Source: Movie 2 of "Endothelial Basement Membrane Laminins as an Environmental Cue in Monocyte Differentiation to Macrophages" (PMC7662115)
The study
The authors film monocytes in postcapillary venules of the cremaster muscle of living, anaesthetised mice and ask whether laminins in the basement membrane under the endothelium affect how these cells behave. The mice are irradiated hosts carrying CX3CR1-GFP/+ bone marrow, so monocytes are GFP-positive. CCL2 is injected into the scrotum beforehand to induce monocyte extravasation.

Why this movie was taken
To see GFP+ cells and laminin α5 together. Left: GFP+ cells, pseudo-coloured by GFP level (blue low, through green and yellow, to red high; see colour bar), with laminin α5 in dim red. Right: laminin α5 alone (red), labelled by injected Alexa 650 anti-laminin α5 antibody. Yellow arrowheads in the opening view mark sites of lower laminin α5. The host is probably wild type, but the caption does not say. Printed clock 00:00 to 60:00, apparently min:s, over 121 frames (about 30 s apart). Scale bar 100 µm.

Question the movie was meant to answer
How do GFP+ cells with different GFP levels move, and where are they relative to the laminin α5 pattern of the vessel wall?

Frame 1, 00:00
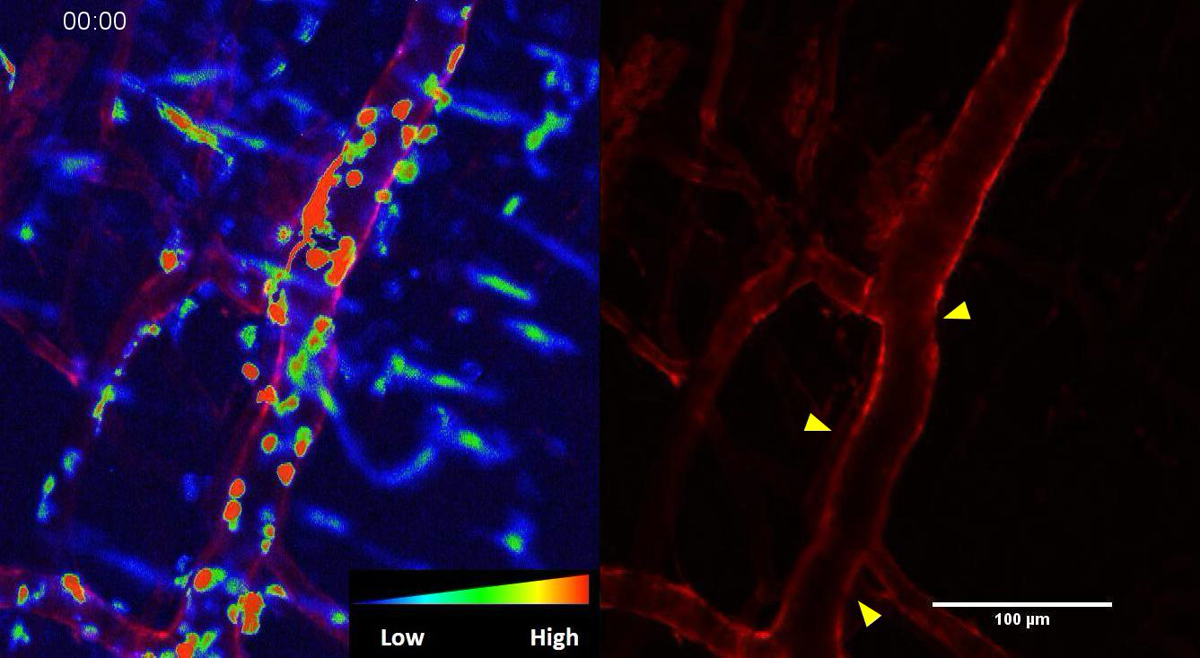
A postcapillary venule and its branches run through cremaster muscle, where blood monocytes can adhere to endothelium, crawl over it, and cross first the endothelial junctions and then the basement membrane. In other work, laminin α5 is patchy in venular basement membrane and leukocytes often exit close to where it is scarce (PMC12677898). CCL2, acting through CCR2, should draw classical monocytes in particular. CX3CR1-GFP separates the populations imperfectly: blood monocytes with high GFP are typically nonclassical patrollers, and those with lower GFP are classical, but macrophages also express it, and depth alters apparent brightness.

Recruitment is already under way. Many compact, GFP-high cells lie within or against the venule, some clustered near the side-branch junction, where one stretched shape could be a spread cell or several in contact. Below the bend, on the side-branch side, one GFP-high body sits astride the α5 line and tapers to a lower-GFP arm on the luminal side, as a cell caught in transit through the wall would; a second lies just outside. Farther out, mostly GFP-lower, elongated cells are probably marrow-derived macrophages lying along muscle fibres. Laminin α5 outlines the venule unevenly, with arrowheads marking weaker stretches.

A projected view cannot place cells that overlie the venule, but a body beyond the edge-on α5 line lies outside the vessel's outline. The coming hour tests whether GFP level goes with different motility and whether cells leave through α5-low wall.

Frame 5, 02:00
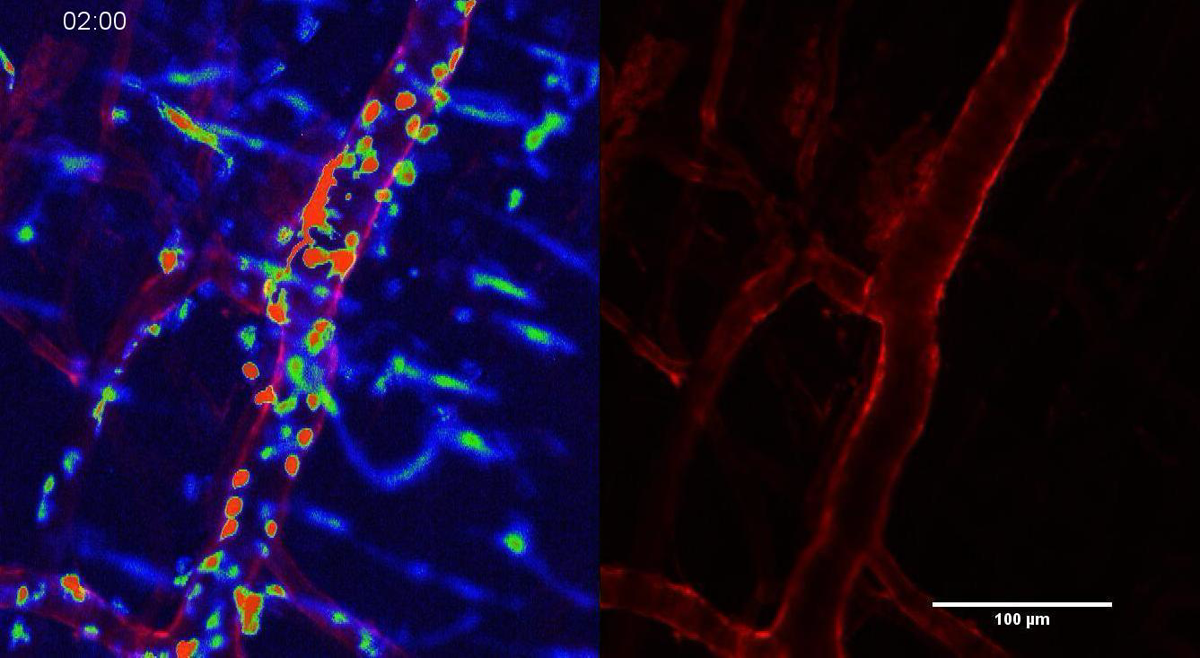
Some GFP-high cells are crawling along the venule while others barely shift. The fastest clear one starts near the lower branch point and travels about 30 µm in two minutes, ending behind two slower cells. Another separates from its neighbour and moves about 20 µm. Several moving cells head the same way along the vessel, while laminin α5 and the tissue around it hold still, so this is not drift. Roughly 10-15 µm/min is far too slow for free blood flow and fits integrin-dependent crawling, though movement just beneath the endothelium would look similar.

The stretched GFP-high mass stays anchored and reshapes only slightly, as spread or tightly adherent cells might. The elongated GFP-lower cells outside keep their places, supporting their reading as tissue macrophages.

One compact cell seems to drop from high to intermediate GFP within about a minute, too fast for GFP loss; probably its depth or shape changed. The body astride the α5 line below the bend keeps parts on both sides and shows little net transfer yet, so if it is crossing, it is slow.

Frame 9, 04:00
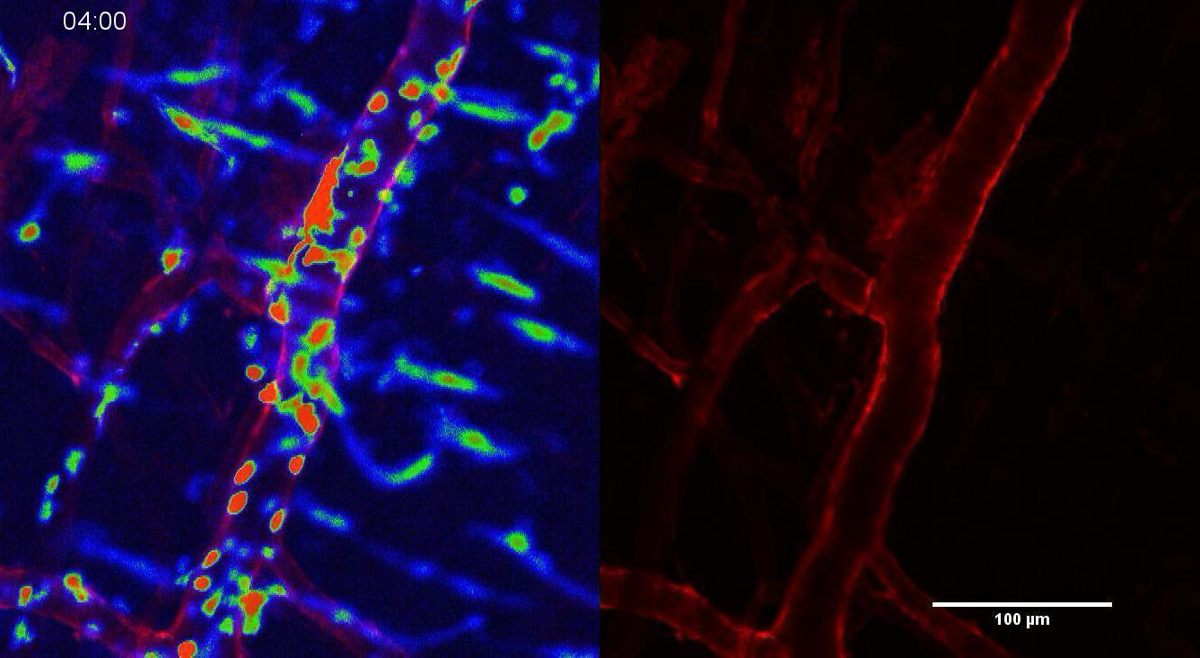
GFP-high cells keep crawling the same way along the venule, but the clearest tracks are now slower, mostly about 3-6 µm/min. The fast crawler from the last interval catches the slower cell ahead, and by 03:00 the two can no longer be separated. They may be in contact or overlapping at different depths, and detachment of one cell cannot be excluded. Farther along, a compact GFP-high cell advances about 10 µm while a GFP-lower one joins it beside a loosely spread group. The GFP-high cell just behind barely moves. Differences in integrin adhesion or local endothelial cues could explain this stop-and-go behaviour, and GFP level alone does not predict who moves.

At 04:00, many stationary extravascular cells brighten together within 30 s while several venular cells dim. GFP synthesis cannot do this; a focal shift probably did, so GFP classes should not be reassigned here. Laminin α5 keeps its pattern, and no cell visibly crosses it.

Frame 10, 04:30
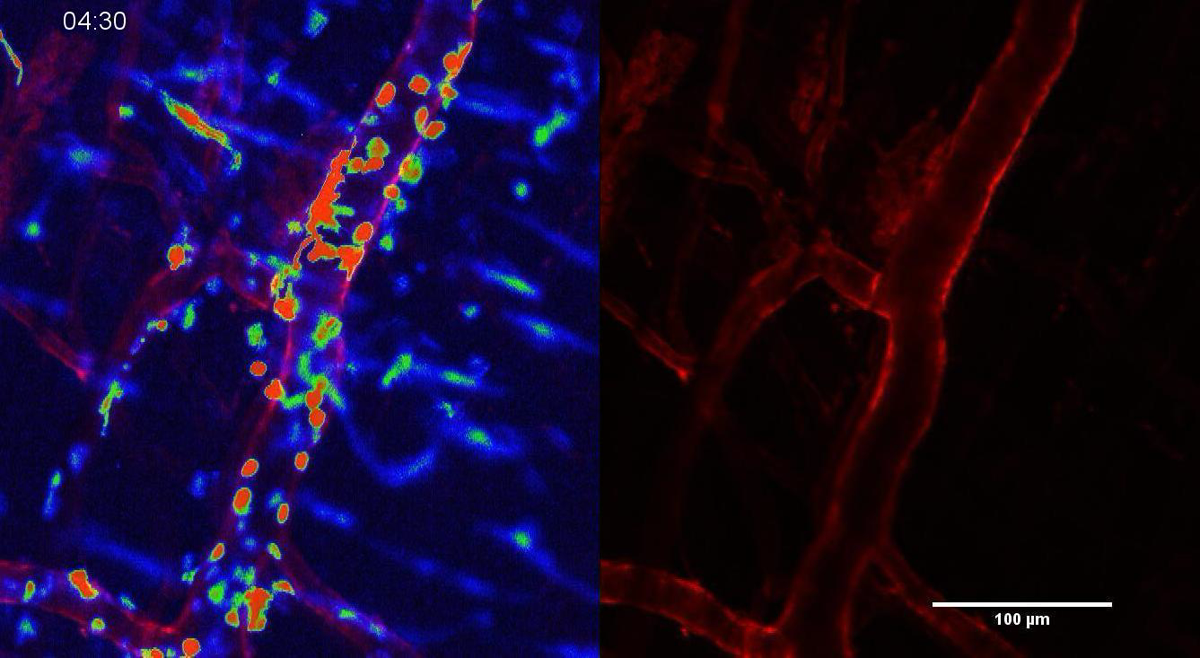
Most GFP+ cells hold their places on the venule during this half-minute. The close-set pair and the neighbouring compact cells below the bend, the cells beside the side branch and the laminin α5-labelled wall all shift together by about 3-4 µm, so most of the apparent movement is tissue displacement rather than crawling. Once that is subtracted, the clearest cells move only 0-3 µm, too little to call migration over one interval. Firm integrin-mediated adhesion could explain this pause.

Several cells along the upper venule return to high GFP, while elongated extravascular cells dim. This near-reversal of the 04:00 change supports a shift in focus and shows that one cell can cross display classes without changing its GFP content.

In the cluster at the bend, two rounded GFP-high bodies now touch where one bright body stood out. They are probably neighbouring cells better resolved by the new focus; division or a fresh arrival is not shown. No crossing of the laminin α5 layer can be seen.

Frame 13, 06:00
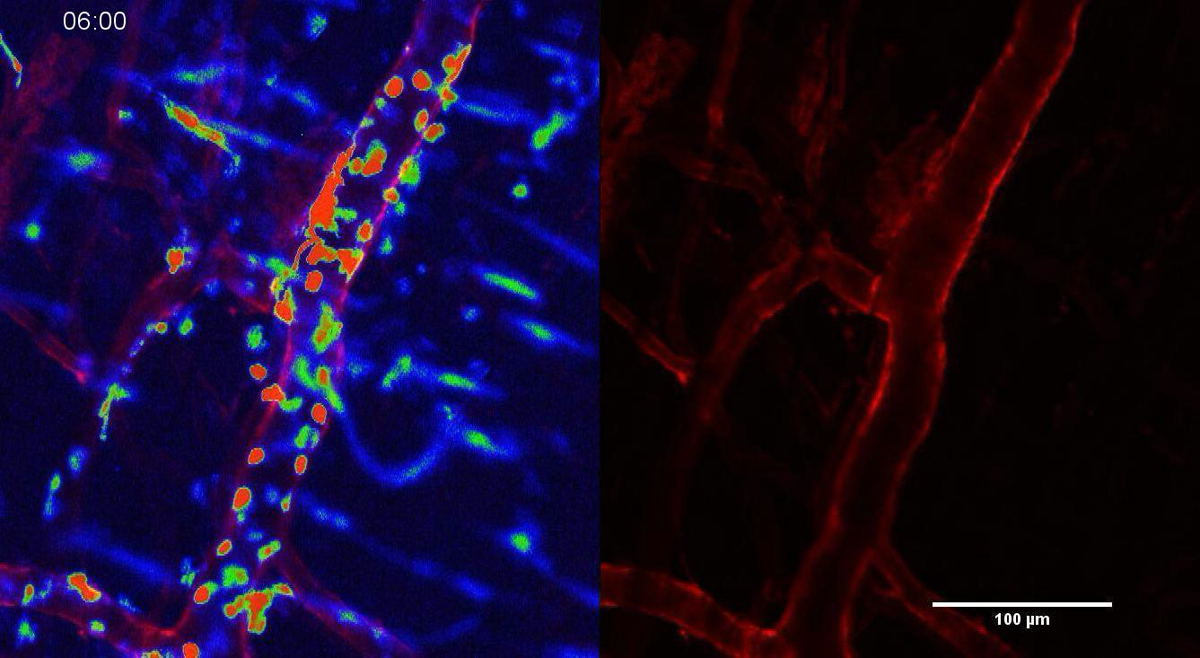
The venule's GFP+ population is turning over while several attached cells resume slow crawling. By 05:00 the upper body of the touching pair at the bend has gone, leaving its lower partner in place and a smaller GFP-high core just ahead, over a lower-GFP cell. The missing body may have detached into the blood, or moved about 10 µm forward to overlap that core.

In the same half-minute a compact GFP-high cell appears below the spread mass near the side branch, then holds still through 06:00. It probably arrested from the bloodstream, where integrins can stop a cell within seconds, though a depth change remains possible. Whether it is the cell that left the bend cannot be told.

Farther toward the lower junction, one GFP-high cell crawls about 7 µm in 90 s while the cell just behind it stays fixed. Others advance 4-6 µm the same way, including one along the opposite wall that dims as it goes. Elongated extravascular cells and the laminin α5 pattern stay unchanged. Below the bend, the body astride the α5 line still has parts on both sides, with no clear net transfer.

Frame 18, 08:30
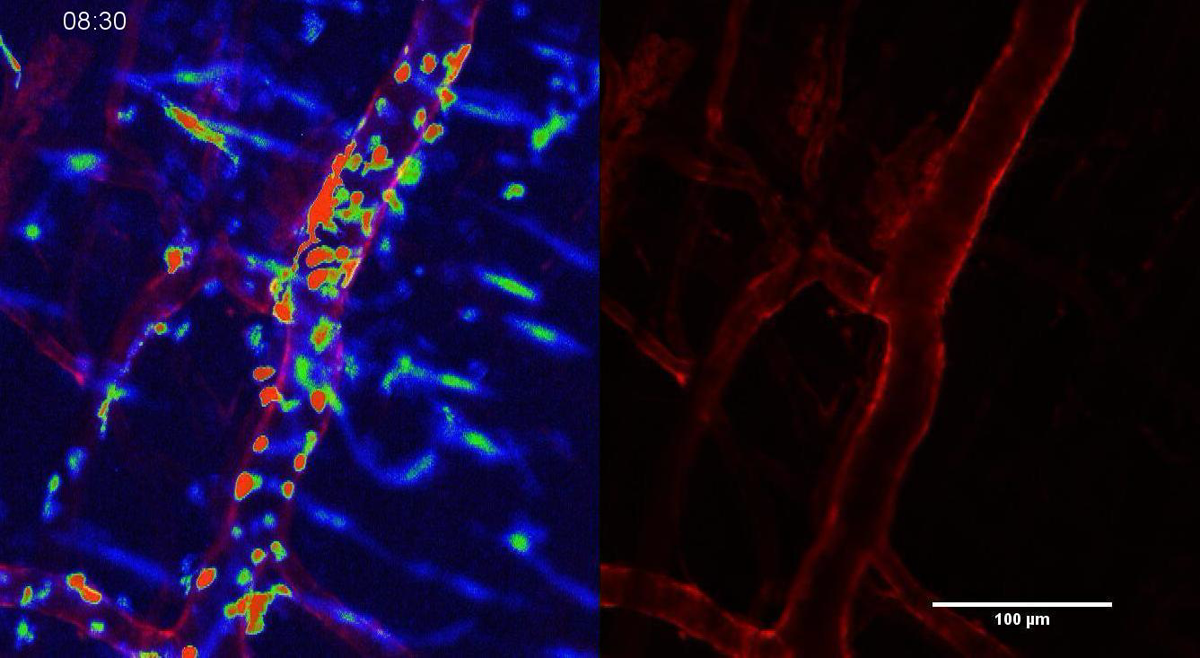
Several GFP-high cells now crawl steadily in the same direction along the venule, each covering about 7-10 µm in two and a half minutes (3-4 µm/min). Near neighbours hardly shift, and neither does the laminin α5 pattern, so tissue drift cannot explain the movement. Adhesion and motility are probably regulated cell by cell.

Brightness remains a poor guide to cell type. Near the lower junction one crawling cell fades from high to low GFP over successive intervals, while another along the opposite wall brightens as it advances. Opposite changes point to individual depth or shape changes, not a shared focal shift.

Turnover continues: a GFP-high core creeps about 8 µm forward at the bend by 08:00 and is lost by 08:30, probably by detachment, though moving out of focus is possible. The presumed arrival near the side branch stays until it is joined by neighbours. Around the spread mass, more separate GFP-high bodies become visible, so part of it is probably a group of cells in contact.

Below the bend, the body astride the α5 line starts to change balance: its luminal part shrinks by about a quarter while the outer part persists, as slow passage outward would look.

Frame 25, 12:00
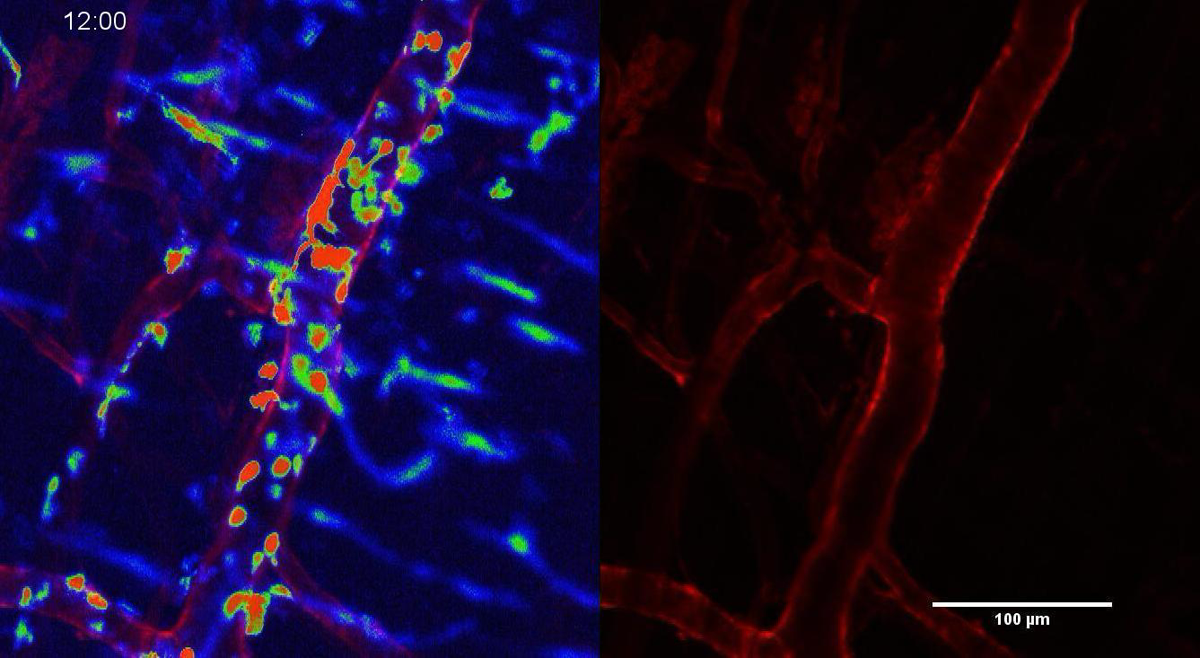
Below the bend, on the side-branch side, a GFP-high cell appears to be passing outward through the venule wall. Its luminal part shrinks to less than half in this interval while the part beyond the α5 line grows by about a fifth, and the neck between them thins to about 2 µm. A perivascular cell withdrawing a process would look similar. This place lies about 20 µm from the middle arrowhead, where projected laminin α5 still reads strong, so any gap is too small to see here.

Elsewhere GFP-high cells continue their stop-and-go crawl in the shared direction, and one makes a fast run. Near the lower junction it advances slowly until 11:30, then apparently jumps about 20 µm by 12:00, leaving its old place empty. Brief loosening and recapture under flow is possible. Two cells nearby move only about 8 and 14 µm in the whole interval.

Another GFP-high cell, at the opposite wall, creeps forward until 10:00 and is gone by 11:00, by detachment or a depth change. Near the side branch, separate bodies close into one continuous mass, as if cells are gathering in contact. Extravascular cells and the α5 pattern hold.

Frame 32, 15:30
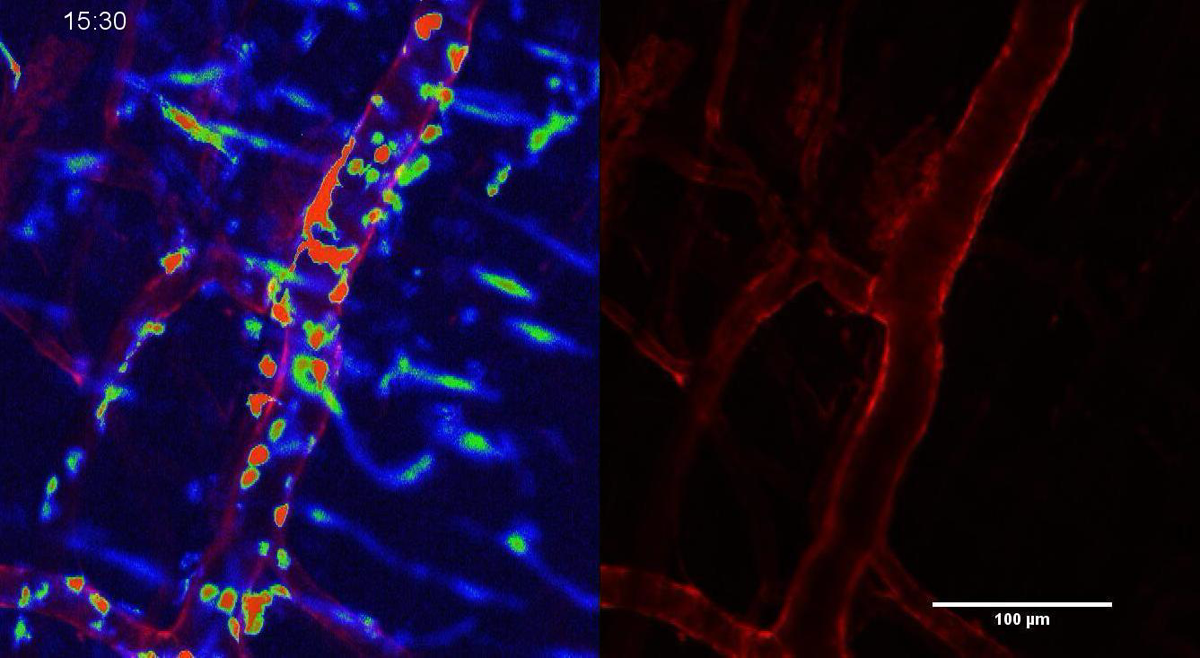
The GFP-high cell below the bend completes its apparent passage through the wall. By 13:30 its luminal part is gone and the whole compact body lies outside the α5 line, tied to it only by a thin thread, as a trailing tail would look. A perivascular cell pulling back a process remains possible, but the steady loss inside with a kept body outside fits transmigration better. The α5 pattern shows no visible opening there.

Other GFP-high cells keep crawling away from the lower junction, though attachment is often brief. By 12:30 a trailing cell has apparently advanced about 14 µm to touch the one ahead, as brief loosening and re-adhesion might produce. The two then move in contact at about 3 µm/min, while a cell on the opposite wall averages about 5 µm/min. Another GFP-high cell is present behind the pair at 14:00, moves about 7 µm in 30 s and is gone by 15:00, probably by detaching, though depth could hide it.

At the lower junction, compact bodies now stand apart beside the large mass, which has lost its side arm; separation plus new arrest is likely. Above the side branch, loosely spread cells look rounder and more separate.

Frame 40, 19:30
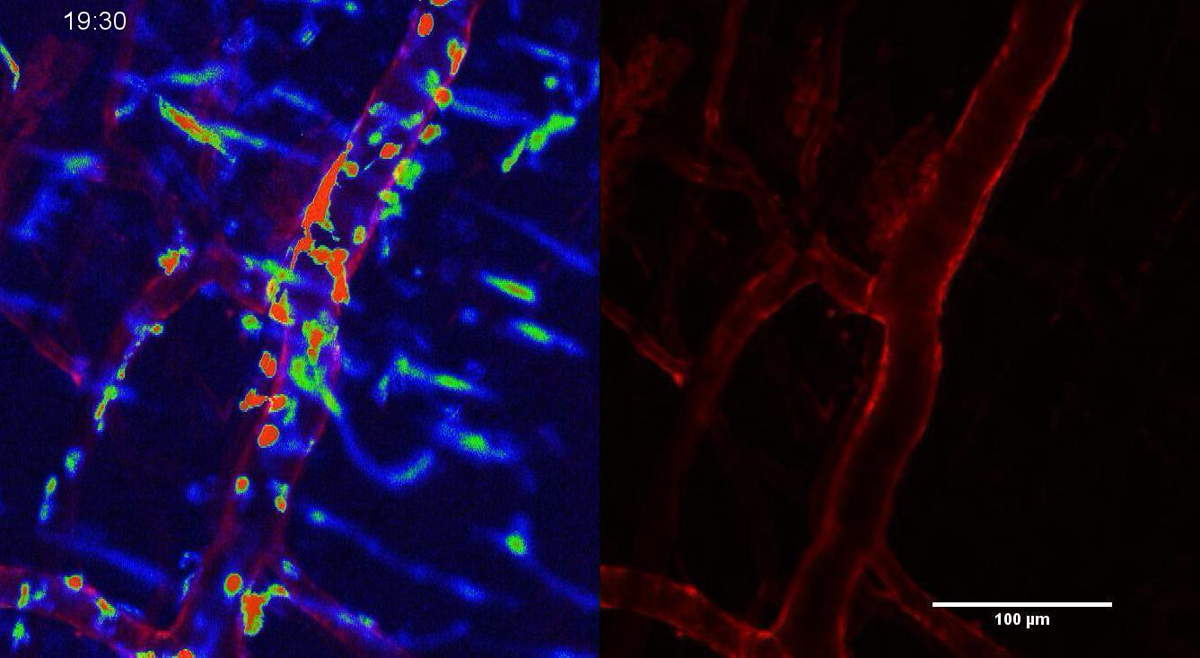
A second GFP-high cell reaches the exit site below the bend. An intermediate-GFP cell crawls about 13 µm to the venule wall, reads GFP-high by 17:00, and from 17:30 is joined to the cell outside by a narrow neck across the α5 line. It may be entering the same passage or simply touching the first cell's tail; no net transfer outward is shown. Reuse would fit a local exit portal.

On the opposite wall, the spread mass joins the cell beside it by 17:30. That cell hugs the α5 line, and at 19:30 a small lower-GFP lobe begins to show beyond it, near the upper arrowhead.

Contact between crawlers is not stable. The leader of the touching pair advances about 13 µm in four minutes, while its follower stays in contact until 18:00 and is gone from behind it by 19:00. A GFP-high cell about 30 µm behind could be the follower after slipping back or a new arrest. Farther up, one cell seems to leave the wall cluster and move about 14 µm against the shared direction, so flow alone probably does not set every path. Nearby, a slow cell trails a thin process, as a still-adherent rear would.

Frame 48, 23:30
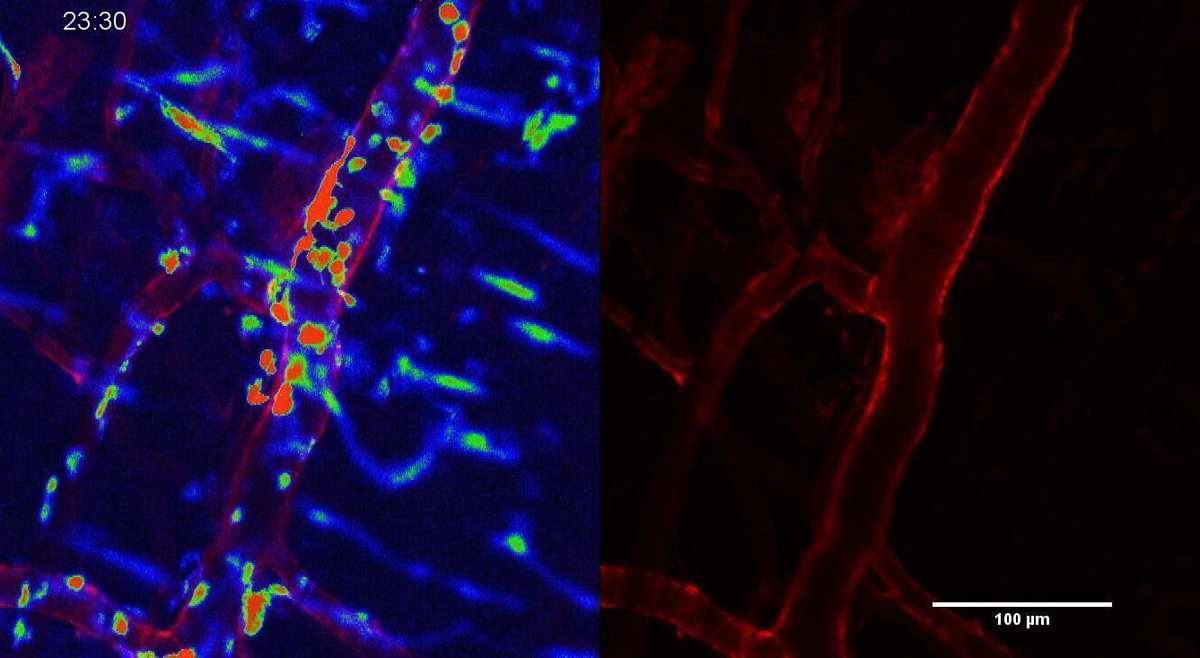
A GFP-high cell opposite the side branch pushes through the venule wall. Between 20:00 and 22:00 much of its body moves from the luminal face to beyond the α5 line, pinched where it meets the line, and by 23:30 a tapering body outside is tied to the wall by a narrow neck. This hourglass fits transmigration squeezing through the basement membrane. It lies within about 15 µm of the upper arrowhead, but α5 still reads fairly strong where the neck sits.

On the side-branch side, the neck joining a second cell to the emigrated one breaks by 23:00 with no gain outside, so a second exit there is not shown. GFP-high cells gather just inside that wall as crawlers meet slower neighbours. The former leader of the touching pair advances about 18 µm and joins them. The cell behind it crawls about 15 µm by 21:00 but is gone by 21:30; detachment is likely, so rapid crawling need not mean secure adhesion. On the opposite wall lower down, a cell hardly moves until 21:30, then crawls about 11 µm in two minutes.

The large mass near the side branch opens into several rounded bodies by 21:30, favouring individual cells in loose contact.

